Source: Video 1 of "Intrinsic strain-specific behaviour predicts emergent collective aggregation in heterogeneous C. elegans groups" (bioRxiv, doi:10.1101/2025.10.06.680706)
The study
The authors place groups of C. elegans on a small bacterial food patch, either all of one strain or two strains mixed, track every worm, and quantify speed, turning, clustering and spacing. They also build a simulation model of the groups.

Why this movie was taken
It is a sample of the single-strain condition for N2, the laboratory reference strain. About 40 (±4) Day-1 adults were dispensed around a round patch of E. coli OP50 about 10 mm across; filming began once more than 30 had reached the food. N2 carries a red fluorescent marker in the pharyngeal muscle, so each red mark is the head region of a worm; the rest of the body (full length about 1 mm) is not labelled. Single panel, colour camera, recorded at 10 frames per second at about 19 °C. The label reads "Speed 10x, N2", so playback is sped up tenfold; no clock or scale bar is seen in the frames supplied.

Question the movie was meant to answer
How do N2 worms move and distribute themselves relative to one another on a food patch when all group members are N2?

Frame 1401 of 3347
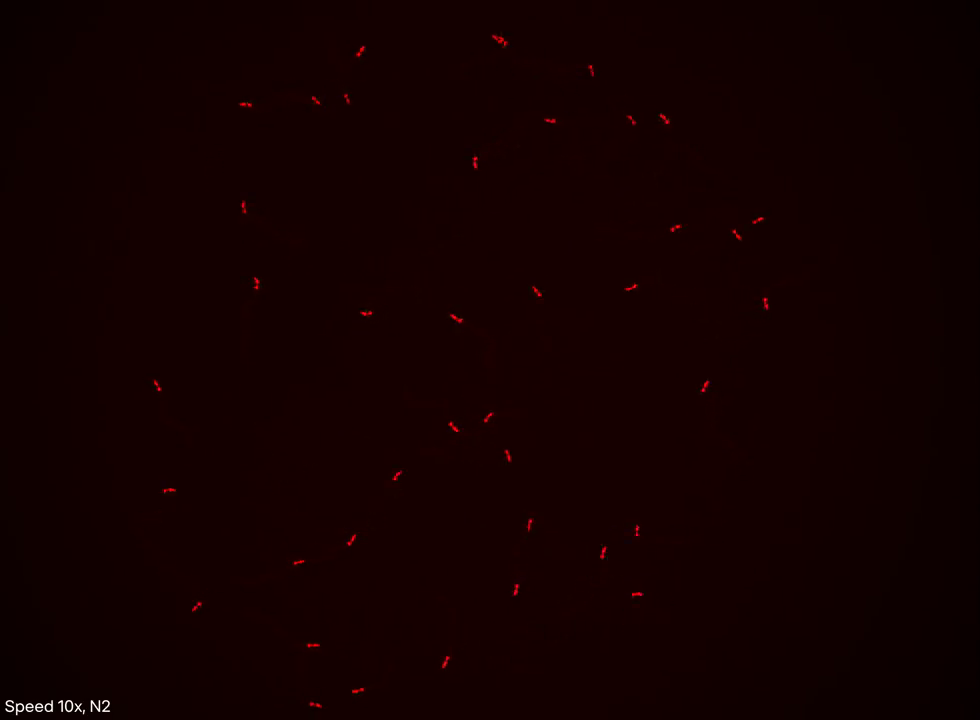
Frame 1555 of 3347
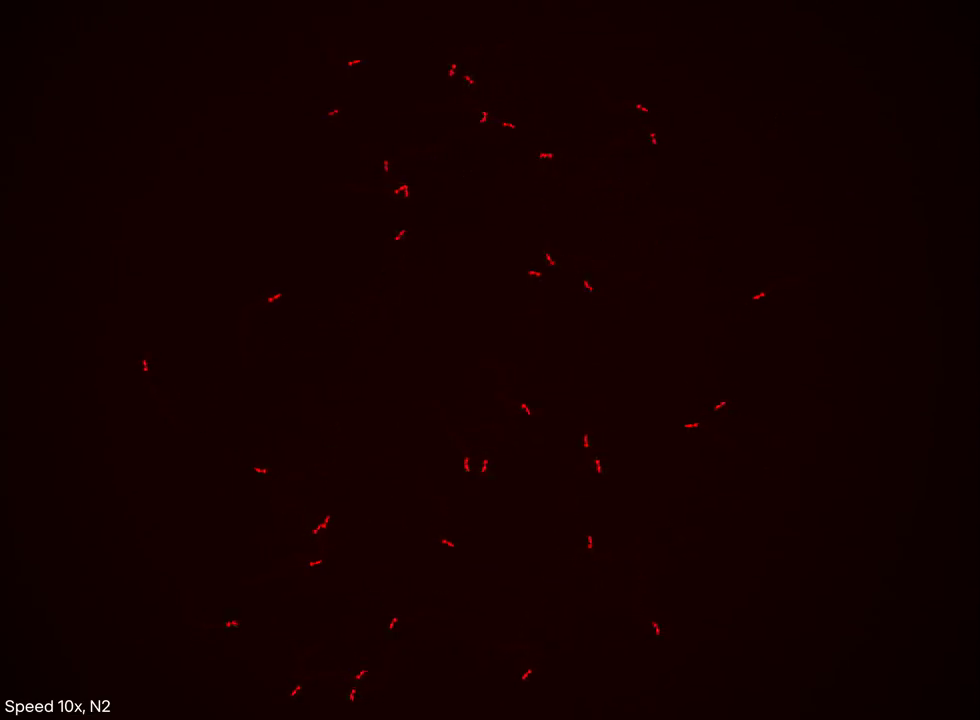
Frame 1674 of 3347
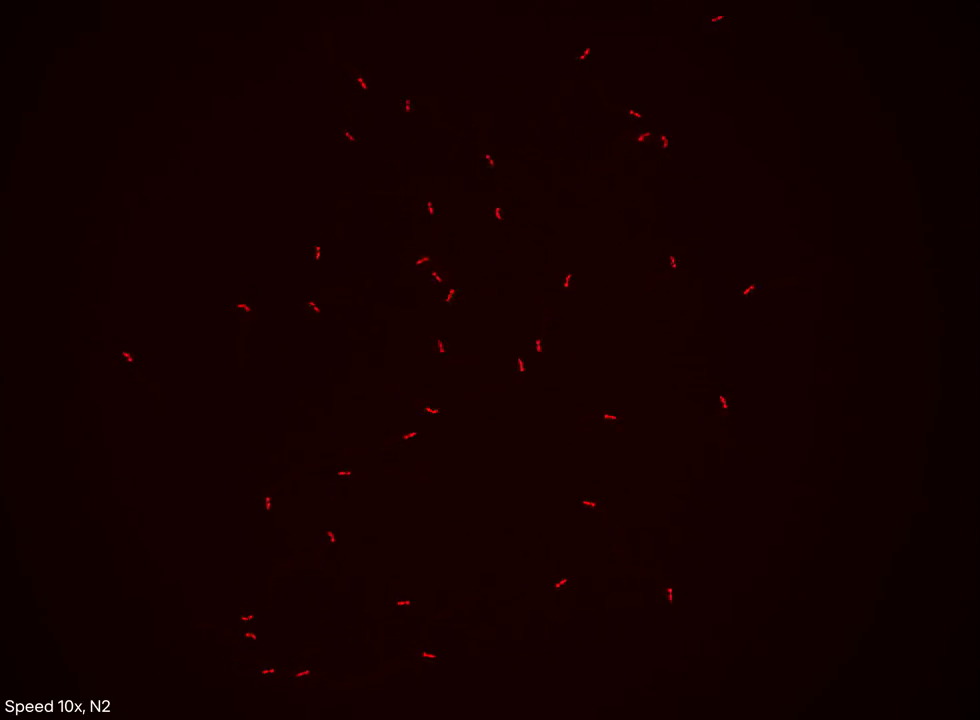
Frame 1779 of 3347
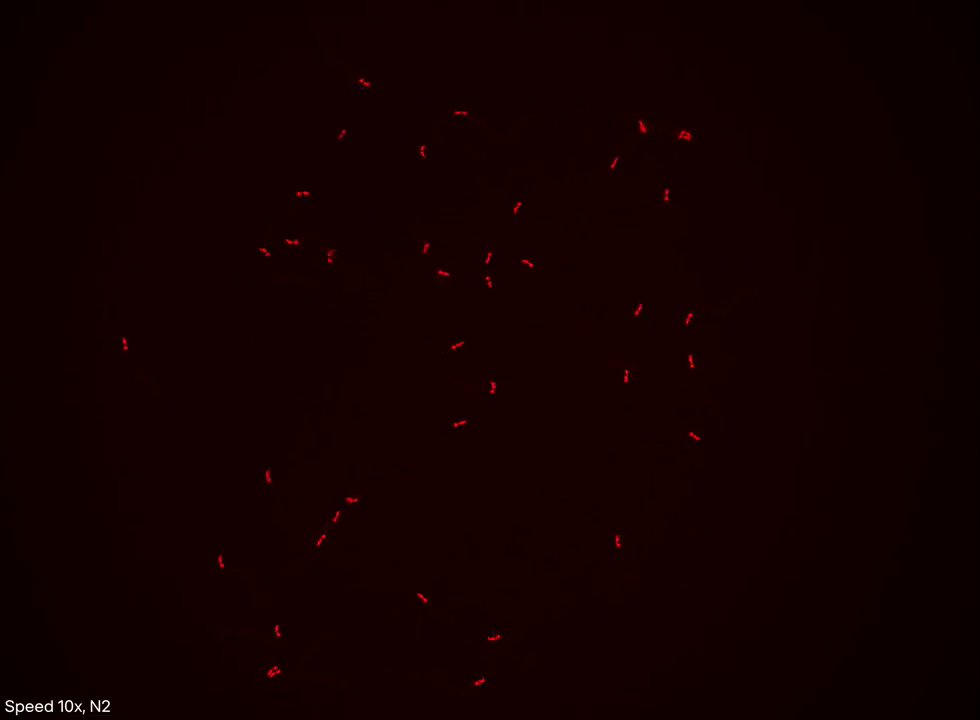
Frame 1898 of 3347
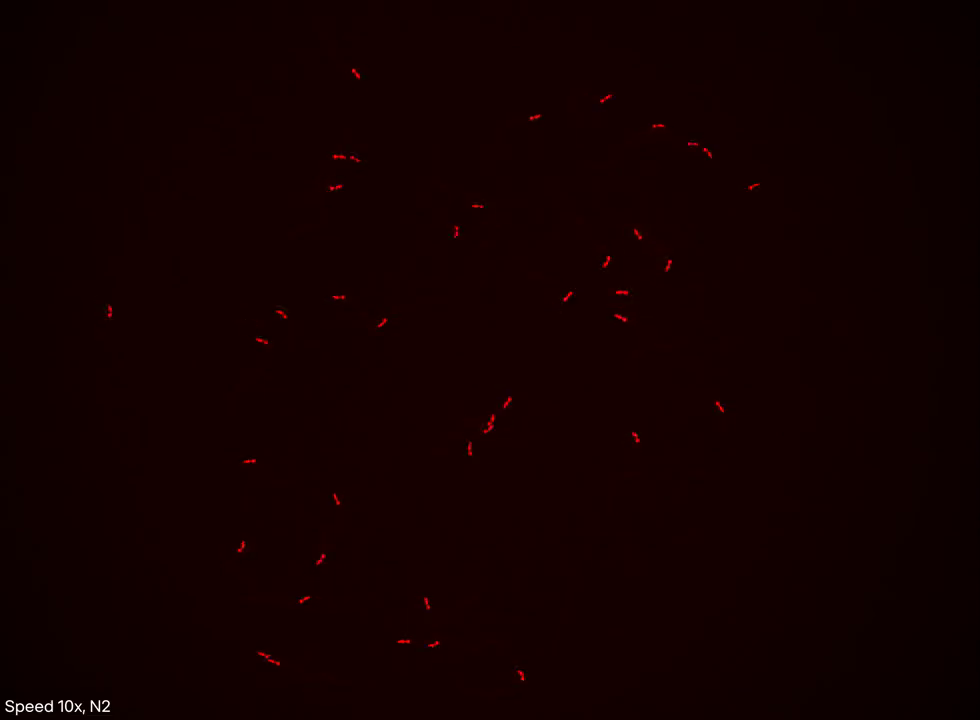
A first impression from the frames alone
A probable single worm dwells for about a third of the movie, creeping along the border while the group roams at its fastest. In successive panels a lone head stays on one flank and shifts only a little between views. It first moves outward slightly and then creeps along the outline toward the upper margin, until a second head is beside it near 2391. The group meanwhile passes its opening pace and becomes mostly mobile by 1898-2087. The notes report this flank worm interval by interval, but not its probable total duration. Established knowledge: N2 worms switch between dwelling and roaming, and serotonin and PDF signalling stabilise those states. Inference: if this is one animal, it is either an extreme dwelling bout or a persistent individual difference, and the slow creep along the edge could be grazing along a contour of food. Continuity of identity is inferred from position.

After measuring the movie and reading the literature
One lingering edge worm, but lingering is common
A single worm really did linger at the left edge of the food for about a third of the film, but it sat in one place for only about a seventh of it, and at least nine other recorded stays in the same film were securely longer.

Two tests cannot be run: whether this worm differs lastingly from others (tracks break) and whether it follows food (bacteria are not imaged). What can be tested is whether it is one worm and whether its stay is exceptional.

The first reader saw a lone head on the left flank, 1339-2391, and guessed one worm in an extreme dwelling bout or of unusual temperament, grazing along a contour.

It is one worm for most of that time. I located every head on every sixth frame (median 38) and linked them. The flank head is one track from 949 to 2071, and montages carry it to about 2311. Two visitors come within about 31 px without merging. A later one merges with it at about 2317-2335, after which identity is a guess. One animal kept to the flank for some 31% of the film.

It did not dwell throughout. It stayed put from about 1309 to 1795 (15% of the film), crept along the outline with a roaming bout between, then turned inward. The group was then at middling speed, not its fastest.

The stay is not exceptional. Of 657 dwell bouts, 14 are longer. Nine of those 14 remain longer when only stretches free of missed detections and close neighbours are counted; five could hide identity swaps. Eleven run at the same moment, so they are not one or two worms counted repeatedly. A second criterion ranks it 14th of 379. Its creep is mid-range among the 20 longest dwells.

Three measurements lean the other way. A constant exit rate makes so long a bout rare, but exit rates rise through the film, and allowing for that predicts 12.6 such bouts (7-19) against 16 seen. Only 3 of the 16 began in the middle third, this one among them, so it was long for its time; of six longer bouts overlapping the stated window, only two pass the strict track test. And dwell time is richer near the outline than roaming time (47% against 34%), though long dwells occur from 0.28 to 0.99 of the radius.

The dwell ended as a visitor arrived, but across worms dwells end no more often with a head nearby (0.0234 against 0.0245 per step). Long dwells occur in three of four other movies.

The source paper plots only population averages for N2 and never mentions roaming or dwelling. N2 dwelling, with states lasting up to tens of minutes, is established (PMC8660023; PMC2762077). Cause and mechanism in this worm are untested, and nothing here is left as new.

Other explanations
(1) Persistent individual difference (about 3%). Not testable here: it needs many bouts from each identified worm, and tracks break. Against: the same worm roams before and after. For: a long bout for its time in the film.
(2) Grazing along a contour of food or border preference as a special cause (about 3%). Not testable: bacteria are not imaged. For: 47% of dwell time but 34% of roam time lies beyond 0.8 of the outline radius, and the path follows the outline from about 1800 to 2071. Against: long dwells occur at 0.28-0.99 of the radius; the worm later turns inward; fresh seeding was used to avoid a dense rim.
(3) Several worms exchanging the place (about 1% to frame 2071). Against: no missed detections in the dwell, heads at least 31 px apart. Undecidable after 2317.
(4) A visitor's contact ends the dwell. For: the bout ends as the second visitor arrives, 1795-1807. Against: the first visit did not end it; across dwells the chance of ending per step is 0.0234 with a head within 50 px and 0.0245 without; rotated-position placebo 0.0229 and 0.0263.

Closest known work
Nearest: PMC8660023 (opened, passages): N2 alternate roaming and dwelling on food; each state can last up to tens of minutes; serotonin and PDF sustain them. Same behaviour; differs in single animals with neurons imaged. Nothing about this worm is new beyond it.
PMC2762077 (opened, Results): N2 on OP50 roam about 20% and dwell about 80% of the time; large evenly spread lawns.
PMC10752585 (opened, passages): two-state HMM on small lawns; median 12% roaming; small lawns denser at the boundary. Similar analysis; asks about leaving.
PMC3610905 (abstract only): a continuum between roaming, dwelling and quiescence.
PMC11422485 and PMC10234630 (abstracts only): individuality across development, much longer tracking.

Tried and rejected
First linker with a 14 px gate fragmented tracks (4,582 pieces); replaced by a velocity-assisted 32 px gate. A heavy tail of dwell times as a finding in itself: rejected, explained by rising exit rates. Contact ending dwells: rejected. Edge creep as unusual: rejected. Clock time could not be fixed: no clock in the frames and no playback rate given, so durations are in file frames. Matching the median step to the paper's N2 speed suggests roughly 0.3 s per frame and a dwell under 3 minutes; inference only. A first run on the other movies failed for memory and was redone.

